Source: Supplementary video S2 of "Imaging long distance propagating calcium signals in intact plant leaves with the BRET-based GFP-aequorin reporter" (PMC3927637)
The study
The authors express G5A, a fusion of GFP and the calcium-sensitive light-emitting protein aequorin, throughout Arabidopsis thaliana (Col-0, 35S promoter), and test whether an ordinary cooled CCD camera can image calcium in intact leaves. G5A needs the added cofactor coelenterazine but no excitation light; it emits light at about 510 nm when it binds calcium.

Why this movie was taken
It is the second example of a whole-plant salt test. A 4-week-old soil-grown G5A plant, treated with coelenterazine, sits with its roots in water in a tube and its rosette above the cap, in a dark chamber. Panel A is a still bright-field view (scale bar 2 cm). Panel B is the light emitted by the rosette, in grey levels (brighter means more light collected). Each frame sums 30 s; the clock reads min:s, from 00:00 to 149:30. The plant had been in the dark for 20 min before time zero. NaCl (200 mM final) is given to the roots at 5 min.

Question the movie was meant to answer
Does light emission from the leaves change after salt reaches the roots, and if so where, when and for how long in leaves of different ages?

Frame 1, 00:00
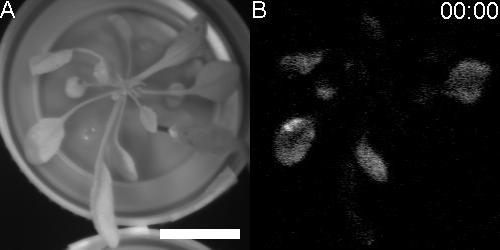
This is an Arabidopsis rosette with its roots in water. The leaves are connected to the roots by petiole veins, whose xylem carries water and ions upward and whose living tissues can carry electrical and chemical signals. Leaf cells normally keep cytosolic calcium near 100 nM by pumping it into the vacuole, ER and cell wall, so opening channels produces a rapid rise. Calcium binding makes coelenterazine-charged aequorin oxidise its cofactor and pass the energy to GFP. Each molecule fires once, so light reflects both calcium and the remaining charged probe. Salt at the roots is both an osmotic and an ionic stress; in other work it triggers root calcium waves that travel toward the shoot. The test is whether leaves respond, and whether age matters.

Salt is still five minutes away, so this is the unstimulated plant. Several blades already glow weakly, one with a brighter patch along its margin, while others, including the small young leaf near the centre, are almost dark. That unevenness need not mean different resting calcium: cofactor uptake, probe level and blade angle probably contribute. The marginal patch could be local calcium release from handling or treatment, or extra charged probe. Twenty minutes of darkness should have removed most chlorophyll afterglow, but one frame cannot exclude a remnant.

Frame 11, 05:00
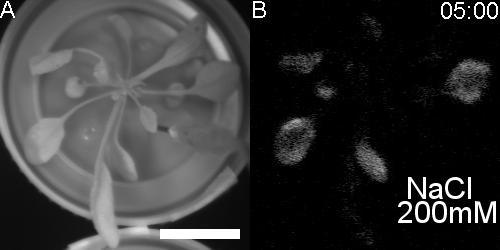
The rosette holds a quiet but not perfectly steady resting state up to the moment salt is given. The shorter lower leaf and the small leaves emit as much as five minutes ago, so calcium entry and removal are probably balanced there, with little charged aequorin spent. The left-hand and upper-left leaves lose about 14%, as a slow afterglow remnant or a settling calcium level would predict. The right-hand leaf does the opposite and climbs smoothly by about a quarter, which afterglow cannot explain; its cells may already be raising calcium, perhaps after handling, or still taking up cofactor.

The marginal patch on the left-hand leaf dims by about 10%, in step with the rest of that blade. A lasting difference in charged probe or in resting calcium there fits better than a transient that is subsiding.

NaCl reaches the roots at this frame, and no leaf has brightened abruptly yet. Any signal must first start in the roots and travel up through the hypocotyl and petioles, so this drifting state is the baseline for judging the response.

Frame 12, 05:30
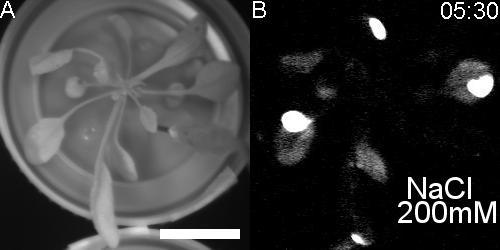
Cells in parts of four leaves raise cytosolic calcium abruptly within the first 30 s after salt. G5A emission saturates at the long leaf's tip, in a distal patch of the right-hand leaf, over most of the short top leaf, and along one margin of the left-hand leaf, overlapping the earlier patch. The other leaves, the petioles and the rosette centre stay near baseline, so calcium entry is local, which also argues against afterglow from stray light.

How the signal arrived is open. The patches lie roughly 1.6 to 3.9 cm from the centre, so a root-derived signal would need about 0.5 to 1.3 mm/s. Vascular calcium waves in Arabidopsis leaves usually run at 0.1–0.5 mm/s, with reports up to 1 mm/s (PMC9586480), and this one would have crossed the petioles unseen. In a second plant given the same salt, petiole bases around the centre lit first, not tips. The left-hand margin also glows up to 2 mm outside its resting outline, through glare or because the leaf was moved. Touch during salt addition is therefore at least as likely; touching a leaf tip can start a calcium rise that spreads toward the petiole, although that took minutes (PMC10511701).

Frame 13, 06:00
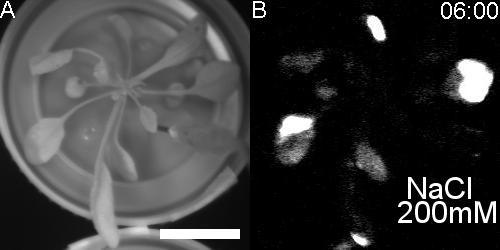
The calcium rise now spreads through blade tissue as a wave. In the right-hand leaf, the saturated G5A zone expands from its distal patch over more than half of the lamina, advancing about 2–4 mm in 30 s, or roughly 0.1 mm/s. In other work, waves along leaf veins run at 0.1–0.5 mm/s, while waves spreading through leaf tissue from a touched spot start near 0.01 mm/s (PMC9586480). The speed therefore points to transport along veins or a fast relay, rather than slow spread of a messenger from one site, although no vein is resolved here.

This wave moves toward the petiole, and the blade base is still at resting level. That weakens the idea of a signal simply entering from the petiole, though in cut cotyledons salt-triggered waves can start at varying points along the veins (PMC9586480), so an unseen vascular signal could have triggered distal cells first. In the left-hand leaf the lit zone grows along its margin toward the tip, while its outer edge draws back about 1 mm to the blade's outline, through a leaf settling or weaker glare.

The top leaf and the long leaf's tip brighten a little further, and no additional leaf responds. Spread is therefore within blades so far, and local touch remains possible as the trigger.

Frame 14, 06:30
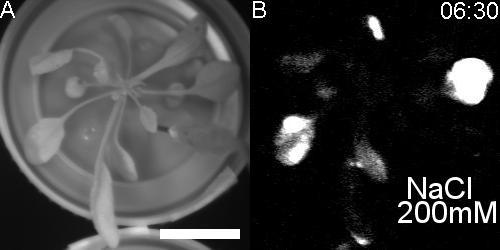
The calcium wave keeps moving and begins to show a trailing side. In the right-hand leaf, where it runs toward the petiole, saturated G5A emission advances another 2–3 mm and covers about four-fifths of the blade, sparing part of the base. The speed stays near 0.1 mm/s without slowing, which favours vein transport or regeneration by cells over diffusion from one source. The zone that fired first is already dropping out of saturation.

In the left-hand leaf, the flank opposite the first patch saturates, while the tissue between, along the midline, rises only to an intermediate level. The far flank overtakes the middle, so a single front crossing the blade is unlikely; a signal delivered through veins to that flank fits better. The first patch shrinks but its core remains saturated.

The top leaf and the long leaf's tip fade by about a third, either as cells pump calcium out or as aequorin is spent. A small focus strengthens where the long leaf's blade base meets the neighbouring shorter leaf. That could be a signal arriving through the petiole or contact between leaves. The young central leaves stay at rest.

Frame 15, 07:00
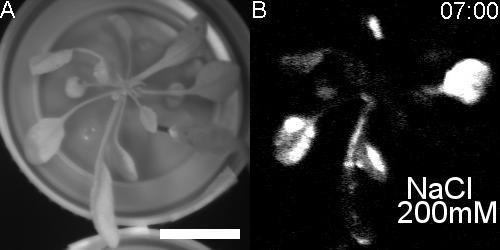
The rosette now shows its first calcium signal along a leaf's connection to the stem. Much of the long leaf's petiole, about 1.5 cm, brightens within 30 s, together with a short segment at the rosette centre. One travelling wave would need roughly 0.5 mm/s, several times the blade waves. In the same 30 s, emission also begins to rise in both young leaves beside the centre, at the upper-left leaf's blade base and petiole, and in the small round leaf under the right-hand petiole. This near-synchronous onset in several leaves is the best support so far for a signal passing through the centre in the petiole vasculature, two minutes after salt. However, the long leaf's blade-base focus came first and its petiole is brighter toward it, so inward travel from that leaf remains possible.

The neighbouring shorter leaf ignites lengthwise on one side of its blade, probably because the midrib or a lateral vein limits or routes spread.

In the right-hand leaf, the inward wave reaches the blade base and faintly the petiole as the distal margin, lit first, dims. Its cells are removing calcium or have spent their aequorin. In the left-hand leaf, emission extends along the lower margin toward the petiole while the early patch shrinks.

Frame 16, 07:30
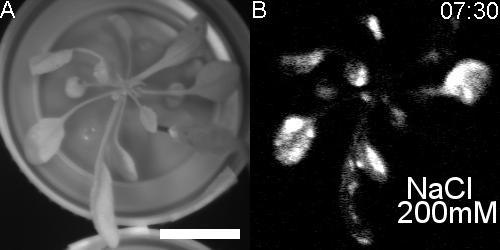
The calcium signal builds in leaves that had only begun to respond 30 s earlier, and it is strongest on their stem-facing side. The small young leaf above the rosette centre rises about sixfold and nearly saturates along its stem-facing edge, and the upper-left leaf brightens further where its blade joins the petiole. The second young leaf rises fourfold, with a faint signal along its petiole. Several separate leaves responding as the centre lit up favours a systemic signal, probably vascular, over touch. Because their first rise shared a 30 s exposure with the centre, it covered the 16 mm of upper-left petiole at 0.5 mm/s or faster. It could have come from the roots or from the long leaf.

The long leaf's petiole has already faded almost to rest, while a focus remains at the centre and weak foci appear along the blade. Its petiole cells probably had a brief calcium transient, though spent aequorin could contribute. In the right-hand leaf, darkening spreads inward from the distal margin, following the earlier wave toward the petiole. The left-hand leaf's emission becomes patchier, perhaps because cells recover at different rates.

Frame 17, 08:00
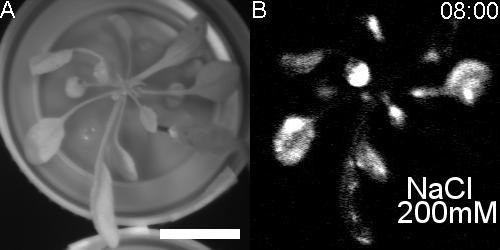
Two young leaves near the centre now carry the calcium signal from the stem side into their blades. In the upper one, saturated G5A emission spreads from its stem-facing edge over most of the small lamina, covering about 2 mm in 30 s, close to the earlier blade-wave speed. In the lower one, the blade base ignites while the tip lags. This shared polarity strengthens the case for entry through petiole veins, followed by slower spread within the blade.

The right-hand leaf does the opposite. Its blade dims broadly, except for a patch at one margin, while a new focus appears about 6 mm from the blade base toward the stem. It lies on the petiole line but also at the stem-facing edge of a small round leaf beneath it. It could be the inward wave continuing at roughly 0.2 mm/s, an outgoing signal, or that round leaf igniting from its own base.

The upper-right leaf responds for the first time, as a weak focus near its blade base. The shorter lower leaf and the upper-left leaf's base fade within 30–60 s of peaking, through calcium removal or spent aequorin, so local transients last about a minute while the rosette-wide response continues.

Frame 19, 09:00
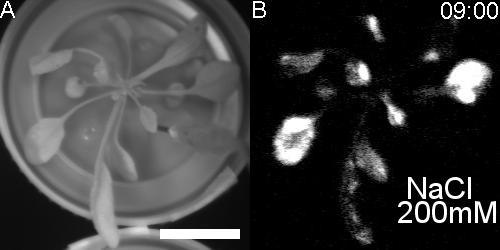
The two older leaves that responded first now raise calcium again, so each blade can respond more than once. In the right-hand leaf, the marginal patch enlarges while an arc along the opposite margin brightens, then the two merge and saturate about half the blade by 09:00. More than half of the tissue that had dimmed is saturated again, so spent aequorin cannot explain its dimming; those cells had largely lowered calcium and kept charged probe. The distal zone that fired first is different: it recovers only to about half that level, because its cells are refractory or have less charged probe left. The petiole focus fades as the blade reignites, so no visible front enters from the stem. Cells leaving a refractory state, or a fast signal through the veins, could restart it. The left-hand leaf intensifies around its rim but stays weaker in the middle, where cells may be refractory or have less probe.

The lower young leaf fills completely by 08:30, then fades unevenly as its upper petiole brightens. The upper young leaf keeps strong emission only along one side, so its cells recover at different rates.

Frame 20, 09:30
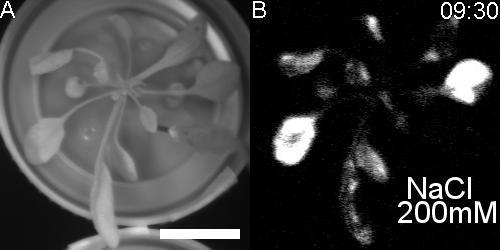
Calcium now rises together in the larger leaves while the small central leaves recover. In the left-hand leaf, it rises inward from the rim, shrinking the weak middle from about 4–5 mm to 2–3 mm across, so most cells there had charged probe and were only late, probably refractory. The closing edge moves at only about 0.03 mm/s, slower than the first blade waves, although gradual intensification everywhere could mimic it. The remaining dim streak points toward the petiole and may be midrib tissue. The upper-left leaf and the long leaf each gain about 40% in the same 30 s, and the shorter lower leaf a little, without a front entering from their petioles. A shared stimulus reaching several large leaves at once would explain this better than spread from the first two.

The lower young leaf drops from saturated to near rest within about a minute of filling, and the upper one loses most of its strong side. Smaller leaves may clear calcium faster, or may simply have spent their aequorin; only renewed emission would separate these.

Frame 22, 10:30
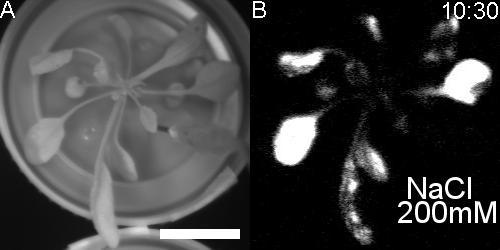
The second calcium rise now strengthens across the larger leaves beyond the first two. The upper-left leaf brightens steadily over a minute until one long side saturates, the long leaf nearly doubles its emission, led by two foci within the blade that begin to saturate, and the shorter lower leaf relights along one side. The foci and strips that had faded after the first transient relight, so their cells had largely cleared calcium and kept charged aequorin. None of these leaves shows a front advancing from the petiole: strips or foci intensify in place. That fits a sustained stimulus delivered through the veins, perhaps lost water tension or salt arriving in xylem, although a fast signal could look similar.

The left-hand leaf's weak middle closes completely, so the streak was late-responding tissue, not cells lacking probe. The right-hand leaf stays largely saturated except for the distal zone that fired first, as its petiole brightens from the blade stemward, which fits outgoing spread. In the upper-right leaf, emission increases distally while the base dims.

The two young leaves by the centre fade further, so either their calcium stays low or their probe is depleted.

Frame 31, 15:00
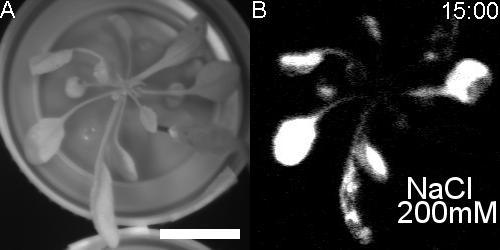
The larger leaves have moved from minute-long transients to a sustained calcium response, now ten minutes after salt. Both older blades stay largely saturated. The long leaf makes its strongest response here: its whole blade brightens around the two foci, peaks near 13:00 and then begins to fall. The upper-left blade peaks near 12:00 and keeps a strong strip, and the shorter lower leaf widens its strip during the first two minutes, then gains slowly. Calcium entry probably continues alongside removal, driven by lasting water-tension loss or ions arriving in the xylem, though saturation hides changes within the brightest tissue.

Petiole cells join gradually. The left-hand and upper-left leaves develop weak emission along their petioles, most of it by 12:30, and the left-hand one reaches almost to the centre. It is strongest beside the blade, which favours outgoing spread, but a gradual rise along the whole petiole fits too.

Decline begins unevenly: the right-hand leaf's weaker distal zone enlarges, and the top and upper-right leaves fade. The small round left-hand leaf climbs to nearly twice its resting level. A similar round blade lies opposite it, so this pair is probably the cotyledons or first leaves, among the oldest rather than the youngest. The young leaves near the centre keep fading.

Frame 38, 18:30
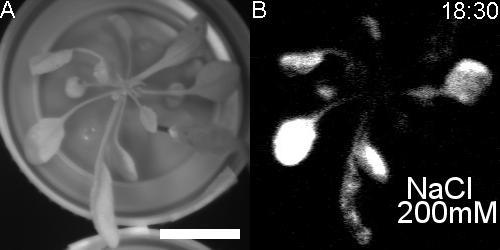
The sustained response is now winding down leaf by leaf rather than across the whole rosette. In the right-hand leaf, G5A emission leaves saturation over about three minutes: the middle and base of the blade fall first and one margin holds longest. The distal zone that fired first is still the dimmest part, at roughly half the level of the rest, although the contrast is shrinking as the rest falls. Most of the blade settles well above rest. Calcium entry has probably weakened while pumping continues, though gradual spending of aequorin would look similar. This decline is slower than the earlier one-minute transients, as expected if the stimulus itself persists.

The long leaf loses about 40% of its emission and its bright foci, keeping a weak glow. The upper-left leaf dims by about a fifth, and the upper-right leaf's basal focus nearly disappears. The left-hand blade stays saturated and the shorter lower leaf nearly so. Leaf age alone therefore does not set duration, since the two older leaves that responded first now diverge; local water supply, salt delivery or probe content could separate them. The young leaves near the centre show no renewed rise.

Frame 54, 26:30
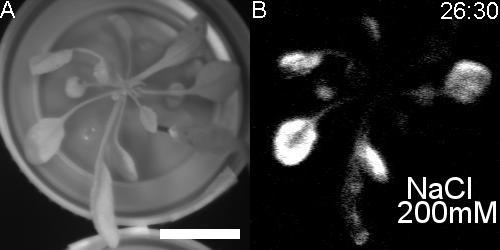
The sustained calcium response is now weakening within the left-hand leaf, starting along its midline. A dim streak appears mid-blade by 20:00, reaches toward the petiole within about a minute, and keeps deepening and lengthening through 26:30, when emission along it has lost about a quarter. The lower flank stays saturated, which may hide a milder decline there.

The streak lies where calcium rose last, so the order of decline is not simply the order of onset. Spending of probe over time alone should have darkened the rim first, since it has been bright longest. Tissue around the midrib may therefore have a smaller rise, quicker removal, or less charged aequorin from the start; filling to saturation earlier showed that probe was present, not that it was equal.

The long leaf falls by half to a weak glow. The right-hand blade dims and evens out, reaching its lowest level near 25:00, and its petiole fades. The shorter lower leaf largely holds its strip, and the upper-left leaf stops falling. The young central leaves show no new rise.

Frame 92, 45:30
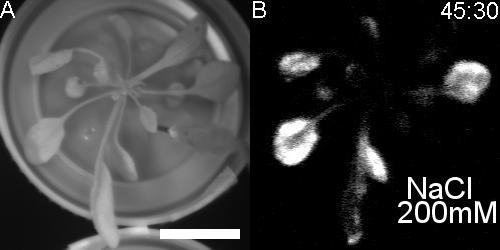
The sustained response has become a plateau that still shifts within leaves, rather than a steady wind-down. In the right-hand leaf, calcium rises again slowly from about 27:00, mainly along the far margin and in a patch on the opposite side, with no advancing front. Renewed emission shows that charged aequorin remained, so probe depletion alone cannot explain its earlier decline. Accumulating ions or continued water loss could be increasing calcium entry there. The shorter lower leaf also starts a slow climb near 30:00, and the upper-right leaf's basal focus rises and fades weakly, peaking near 36:00.

The left-hand blade stays near saturation with its midline streak, the upper-left blade holds, and the small round left-hand leaf falls to about its resting level, so leaves still follow separate courses.

The long leaf's emitting tip drifts steadily, by about 2 mm, as its glow becomes more compact. The leaf is probably bending or twisting, perhaps through turgor loss, although a normal leaf movement is possible; the altered viewing angle may contribute to its brighter tip. The upper young leaf by the centre develops a faint brighter rim on one side, barely above its lowest level; the lower one does not change.

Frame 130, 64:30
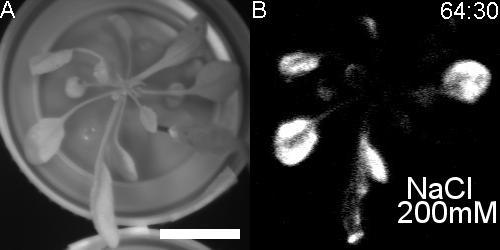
The larger leaves hold raised calcium an hour after salt, and the right-hand leaf is still climbing. There, G5A emission strengthens slowly over 19 minutes as the saturated far margin broadens and the patch on the opposite side grows toward it; the blade base lags. The distal zone that fired first, long the dimmest part, catches up with the rest, so it had kept charged aequorin and its dimness was mainly lower calcium. No front enters from the petiole, so the cells are probably responding to a stimulus that builds up locally, such as ions or water loss. The shorter lower leaf gains nearly a tenth and the long leaf's blade about a quarter, so the slow rise is shared.

The upper-left leaf develops a brighter rim around a dimmer midline, as the left-hand leaf already had, and the long leaf's tip brightens by half. In other plants, the transpiration stream concentrates sodium at tips and margins, which could explain this shared pattern, although flow in darkness is probably slow. Curled edges would also send more light per area, and midline tissue may have less probe.

The left-hand petiole weakens slightly while its blade stays saturated. The small round left-hand leaf falls below its level before salt, probably because it has spent part of its aequorin. The young central leaves stay faint.

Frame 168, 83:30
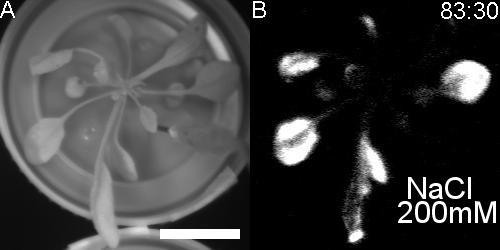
The larger leaves are still in the sustained calcium response nearly 80 minutes after salt, and the slow rise continues in several of them. In the right-hand leaf, saturated G5A emission joins the far margin to the opposite patch and nearly doubles in area, fastest until about 77:00 and more slowly afterwards. The petiole-facing part stays graded and weaker. The saturated boundary shifts only about 2–4 mm, or roughly 0.003 mm/s, some 30 times slower than the early waves. This favours gradual local build-up of ions or water deficit over a relayed signal, with distal cells most affected, although more charged probe distally could give the same gradient.

The shorter lower and upper-left blades and the long leaf's blade gain roughly 10–25%. The long leaf's tip strengthens into a compact saturated spot, which continued curling could help produce. The left-hand blade holds with its midline streak.

The upper young leaf beside the centre also rises, by about a third and to more than twice its level before salt, chiefly along one rim. Its early transient therefore did not exhaust its aequorin, and the slow phase is not confined to larger leaves. The lower young leaf stays flat. The small round left-hand leaf brightens for about five minutes around 77:00, then returns.

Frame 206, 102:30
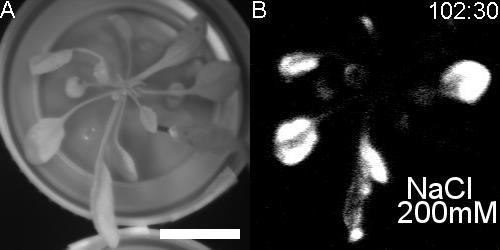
The larger leaves stay in a slowly changing calcium response more than an hour and a half after salt, with no new wave. The left-hand blade remains largely saturated with its midline streak. Calcium entry probably still roughly balances removal there, with only a small share of charged aequorin spent per minute, although saturation could hide a slow decline.

The right-hand leaf is still gaining, but slowly: its saturated distal area grows by about a quarter while the petiole-facing part stays level, so the contrast within the blade sharpens. Basal cells may hold a steadier calcium level or a smaller probe supply, while distal cells continue to face more ions or water deficit. The shorter lower leaf climbs by another tenth, and the upper-left leaf levels off at its late maximum.

The long leaf's tip reverses. Its saturated spot peaks near 82:00 and loses about a fifth by now, although the leaf hardly moves, while the rest of its blade keeps rising. Falling calcium or spent aequorin at the tip both fit. The upper young leaf beside the centre edges up, and the lower one remains faint without change.

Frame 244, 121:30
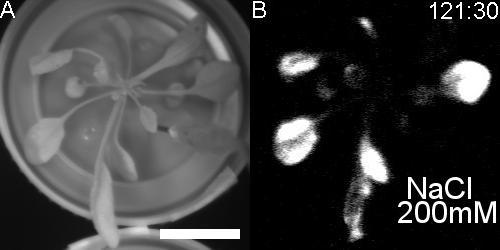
The sustained response is now diverging further, rising in some leaves while distal tissue in others falls. In the shorter lower leaf, saturated G5A emission widens by about 1.5 mm over the interval, from its long-standing strip across most of the blade. Calcium is probably still climbing there without a relayed wave, so charged aequorin remains nearly two hours after salt. The short top leaf, which had faded since its first bright response, also begins to regain emission after about 108:00.

The long leaf's tip does the reverse: its compact saturated spot, already weakening, loses another third and becomes a graded, patchy glow. The left-hand blade also dims along its distal margin, beside the persistent midline streak, and the upper-left blade weakens slightly. Spent aequorin is a plausible cause in tissue that has emitted strongly for so long, but recovering calcium or, at the long leaf's tip, a changed blade angle could look the same. Steadily worsening ion load at every tip would not by itself predict this loss.

The right-hand blade largely holds. The small round left-hand leaf flares once at 114:00 and relaxes within about a minute, so brief transients still occur. The upper young leaf stays well above its level before salt, and the lower one remains faint.

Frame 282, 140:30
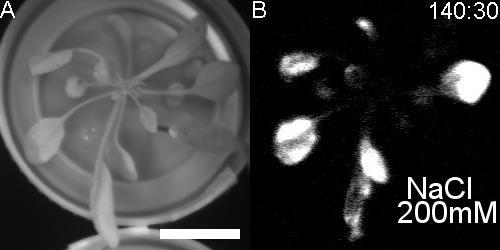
The larger leaves remain in the sustained calcium response more than two and a quarter hours after salt, but one of them now produces a fresh transient. The upper-right leaf, almost dark for over an hour, lights a focus near its blade base from 134:00. It peaks at 135:30, a second spot about 3 mm toward the tip follows within a minute, and both are nearly gone by 140:00. The spread, at roughly 0.05–0.1 mm/s, resembles the early blade waves. This leaf therefore still held charged aequorin and excitable cells; what triggered it is not visible.

The right-hand and shorter lower blades stay saturated, so the shorter leaf's late rise has levelled off. The short top leaf gains a further third. Decline continues where it had begun: the long leaf's tip loses about 40%, and the distal part of the left-hand blade's lower flank dims while the opposite flank stays saturated. Spent probe and falling calcium both still fit. The upper-left blade loses a little.

The upper young leaf holds a plateau at more than three times its level before salt, brightest along its rim. Afterglow cannot grow in darkness, so its cells keep charged aequorin and a modest late calcium rise. The lower young leaf stays faint.

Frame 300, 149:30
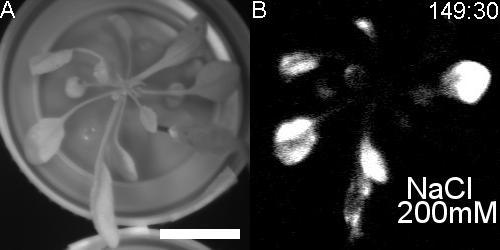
The larger leaves end the recording still in the sustained calcium response, 144 minutes after salt, with no new wave in these last minutes. The right-hand and shorter lower blades stay largely saturated, so their cells still hold charged aequorin, and the short top leaf is still gaining slightly. The left-hand blade's lower flank keeps dimming toward the level of the midline streak while the opposite flank stays saturated. The long leaf's tip and the upper-left blade keep losing emission. Falling calcium and spent probe remain inseparable there; discharging the remaining aequorin at the end would separate them.

The young central leaves end differently: the upper one at over three times its level before salt, the lower one only slightly above it. Over the whole movie, then, they gave brief early transients, followed in one by a weak, slow late rise, while most larger leaves gave transients followed by a strong response lasting hours, its course varying between leaves. Fast waves and slow build-up probably reflect different stimuli, an early fast signal and later water deficit or ions. Without a water-only control here, handling could still explain the first patches.

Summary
Salt at the roots is an osmotic and ionic stress that can signal to the shoot through vessels and living vein tissue. Leaf cells respond by letting calcium into the cytosol, then pumping it out; G5A reports the balance, limited by remaining charged aequorin. Before salt (00:00–05:00) the leaves glowed weakly, with slow drifts: the right-hand leaf rose by about a quarter. By 05:30 patches in four leaves had ignited. Waves then crossed blade tissue at about 0.1–0.2 mm/s, a speed known for leaf veins and about ten times faster than local touch waves (PMC9586480). At 07:00 a petiole and the rosette centre lit while two young leaves and the upper-left leaf began to respond from their stem side. Many of these rises lasted about a minute. From 09:00 larger leaves rose again, showing that they had kept charged probe, and by 10:30 several had entered a sustained response. The right-hand leaf dipped until about 25:00 and then climbed for more than an hour; the shorter lower leaf climbed until about 122:00. One young leaf and the top leaf also gained slowly late on. Continued entry, from water deficit or arriving ions, probably maintained the response, unevenly, to 149:30.

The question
Partly answered. Leaf emission clearly changes after salt: 05:00 is a drifting but low baseline, and 05:30 shows local ignition within 30 s. Two small central leaves start to respond at 07:00, peak near 08:30 and fall back by about 10:30; the upper one then rises slowly from about 40:00 to more than three times its resting level. Several larger leaves respond for over two hours, mostly in their blades (10:30, 64:30, 149:30). Age is not the whole rule, because the large upper-right leaf responds only weakly or briefly (about 11:00, 36:00 and 135:30). Age is also inferred from size and position, and two small round leaves are probably cotyledons or first leaves. The hours-long phase may vary between plants: in a second plant given the same salt, leaves peaked around 16–22 min and were nearly back to rest by 55 min. Saturation and unequal probe prevent comparison of calcium levels, and without a water-only control handling cannot be excluded as the first trigger.

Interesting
1. The first patches ignite far from the stem, and the right-hand leaf's wave runs toward its petiole (05:30–07:00), whereas the second plant lit first at its centre. A fast hydraulic or electrical signal may trigger distal cells, or touch may. The direction is fairly certain, the cause is not. Test with water-only addition, petiole electrodes and glutamate-receptor-like channel mutants.

2. The left-hand leaf's midline rises last and dims early, leaving a streak between brighter flanks (09:30, 64:30). The upper-left leaf looks similar but weaker. Midrib tissue may see less salt or clear calcium faster, or hold less probe. The pattern is clear; the meaning is uncertain. Test by discharging all remaining aequorin, mapping sodium, and using a ratiometric calcium sensor.

3. The right-hand leaf dims until about 25:00, then climbs slowly without a front until about 100:00, and even the zone that fired first catches up. Water deficit or ion build-up might drive a second phase. I am fairly confident that charged probe remained, less so about the driver. Test with sorbitol matched to the salt's osmotic strength, alongside leaf turgor and sodium measurements.

